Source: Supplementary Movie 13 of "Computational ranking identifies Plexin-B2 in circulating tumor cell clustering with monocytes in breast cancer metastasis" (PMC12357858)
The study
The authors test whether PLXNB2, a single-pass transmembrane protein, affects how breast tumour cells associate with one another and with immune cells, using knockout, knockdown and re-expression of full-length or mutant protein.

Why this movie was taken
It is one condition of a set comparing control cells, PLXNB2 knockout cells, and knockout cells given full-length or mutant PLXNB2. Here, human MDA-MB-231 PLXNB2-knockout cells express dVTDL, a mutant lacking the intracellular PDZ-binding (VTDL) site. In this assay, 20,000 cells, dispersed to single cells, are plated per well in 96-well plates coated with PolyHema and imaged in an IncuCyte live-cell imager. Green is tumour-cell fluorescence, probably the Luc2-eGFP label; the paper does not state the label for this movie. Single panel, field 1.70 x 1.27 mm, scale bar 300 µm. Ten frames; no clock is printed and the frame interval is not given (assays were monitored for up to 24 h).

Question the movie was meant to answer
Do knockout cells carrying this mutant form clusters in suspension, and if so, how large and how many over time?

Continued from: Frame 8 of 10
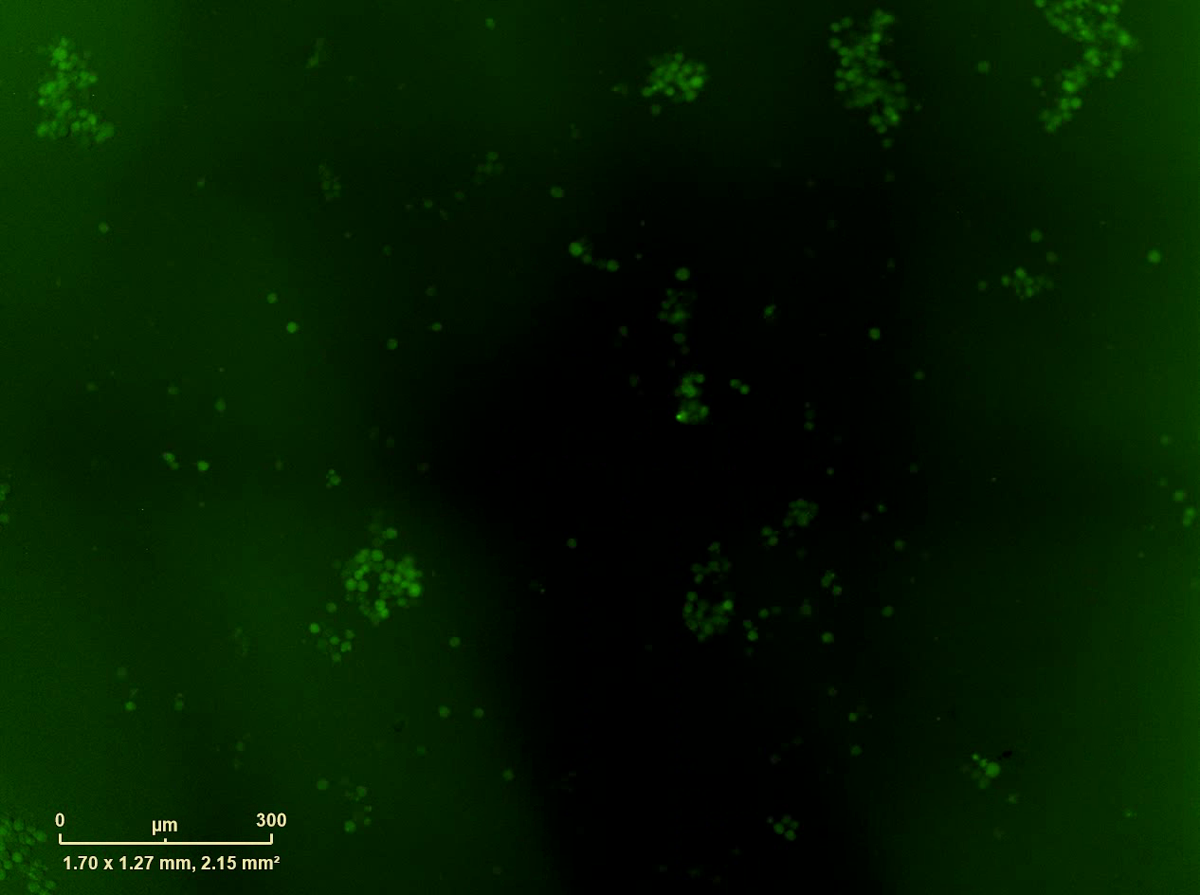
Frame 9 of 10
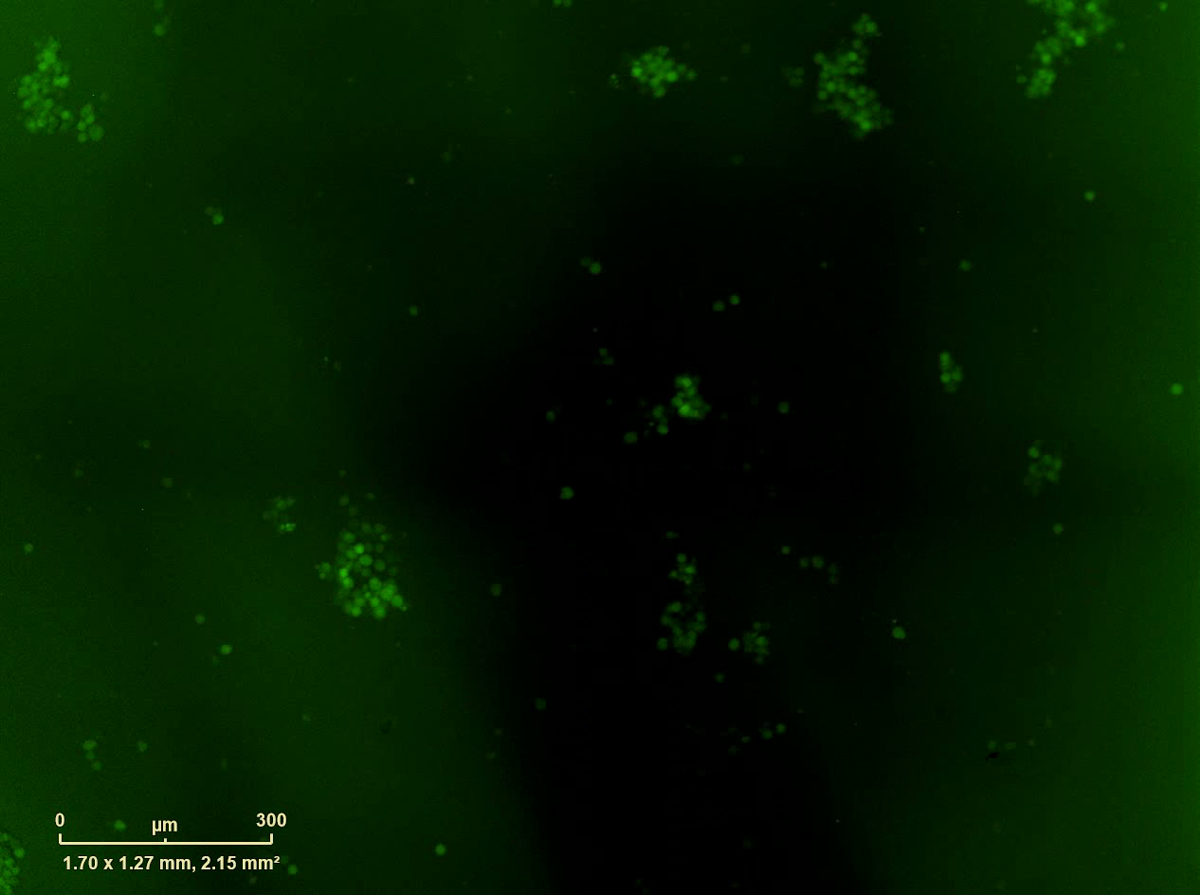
The dVTDL-expressing knockout cells now hold their clusters better than at any earlier point. The main assemblies across the field persist with recognisable outlines, shifted together by only about 25 µm, most of which is movement of the viewed area because specks on the well floor shift by nearly 20 µm the same way. Singles and small groups between them have been reshuffled and are fewer. This makes the quiet-patch explanation I raised before less likely, and supports lasting cell-to-cell contacts, although larger clusters also settle harder and resist drift.

Some clusters have also reorganised locally. The ring-like cluster has largely filled its central gap, stretched to about 95 by 135 µm, and its footprint has grown slightly. The loose satellite group beside it has gone from that side, but a similar small group now lies on another side, so those cells may have been captured or only carried round. Near the field centre, two adjoining clumps now form one crowded clump about 65 µm across, consistent with joining and some tightening. The corner assembly shows the opposite: a lobe of about eight cells that was attached before is now separated from it by a narrow gap, so some links between lobes are weak enough to open. A nearby two-part group keeps its open ring, and the larger assemblies stay irregular, so compaction remains patchy.

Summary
MDA-MB-231 cells cannot anchor to PolyHema, so fluid movement brings them together and surface adhesion decides which contacts last. The PLXNB2-knockout cells carrying dVTDL began mostly as singles and doublets (frame 1). They formed loose groups of about 4–12 cells by frame 3, with one strand-bearing assembly of about thirty. By frame 5 several open assemblies held tens of cells, probably through capture of singles and group joining. The viewed area jumped along the well between frames 1 and 2, 3 and 4, and 5 and 6 (by about 235, 170 and 325 µm), so the open network of about a hundred cells in frame 6 is largely a different sample. It was gone by frame 7 in a steady view, through drift, break-up or both. From frames 7 to 9 some assemblies stayed recognisable while others drifted in, singles became fewer, and some clusters filled gaps, although one lobe came loose in frame 9. Clusters remained irregular, with most cells round. Frame 10 repeats frame 9. No clock is given, so only the order of events is known, within an assay of up to 24 h.

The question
Yes, these cells form clusters. Frames 3 and 5 show growth, and frames 8–9 show persistence, the best evidence for adhesion. In frame 9, I estimate five or six large assemblies, roughly 100–190 µm long with about 20–50 cells each (some cut by the field edge), plus around half a dozen smaller groups. Clustering alone does not show that dVTDL restores function. In the matching single-field movies, knockout cells without added PLXNB2 and cells with the dECTO mutant also gather into open sheets: by frame 5 about half of the labelled area lay in assemblies larger than 2,500 µm² in control, dVTDL and dECTO cells, and about 70% in the knockout. Later, knockout sheets reached several hundred cells and then mostly left the field, whereas by frame 9 the largest assembly covered about 45,000 µm² in the control and 10,000 µm² with dVTDL. The full-length movie starts already clustered, so it cannot be matched in time. Single drifting fields cannot rank the conditions; replicate wells are needed. In human embryonic stem cells, dVTDL largely rescued the loss of Plexin-B2 (PMC8517024), which makes rescue plausible here but does not show it.

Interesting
First, tightening lagged behind contact. Sheets were open in frame 5, while several clusters were crowded in frame 9; neighbour spacing in the larger groups fell only slightly, from about 27 to 25 µm. Actomyosin tension may arise without the VTDL link, or adhesions may slowly mature; stacking could look similar, and this line forms loose spheroids anyway (PMC13116449). Confidence is low to moderate. Confocal volumes, active RhoA measurements and ROCK or myosin inhibition, compared with full-length rescue, would test this.

Second, a faint strand was present in frames 2–5, with cells lined up along it by frame 5. It could be matrix, released DNA or a foreign fibre that seeds aggregation. Hyaluronan on the cells themselves is another possible glue, since it clusters this line elsewhere (PMC12881594). Confidence in the alignment is good, but low for its identity. Fibronectin, hyaluronan and DNA staining, enzyme treatment and filtered medium would help.

Third, the number of cells that could be told apart rose to frame 5, then fell by more than half by frame 9. The control, knockout and dECTO movies also peak and decline, so this is not special to dVTDL. Overlap within clusters and export from the field probably explain much of it; death of cells without contacts might add to it. Confidence is low. Whole-well imaging with a caspase or membrane-integrity dye would separate these, and show whether clustering protects cells from detachment-induced death.

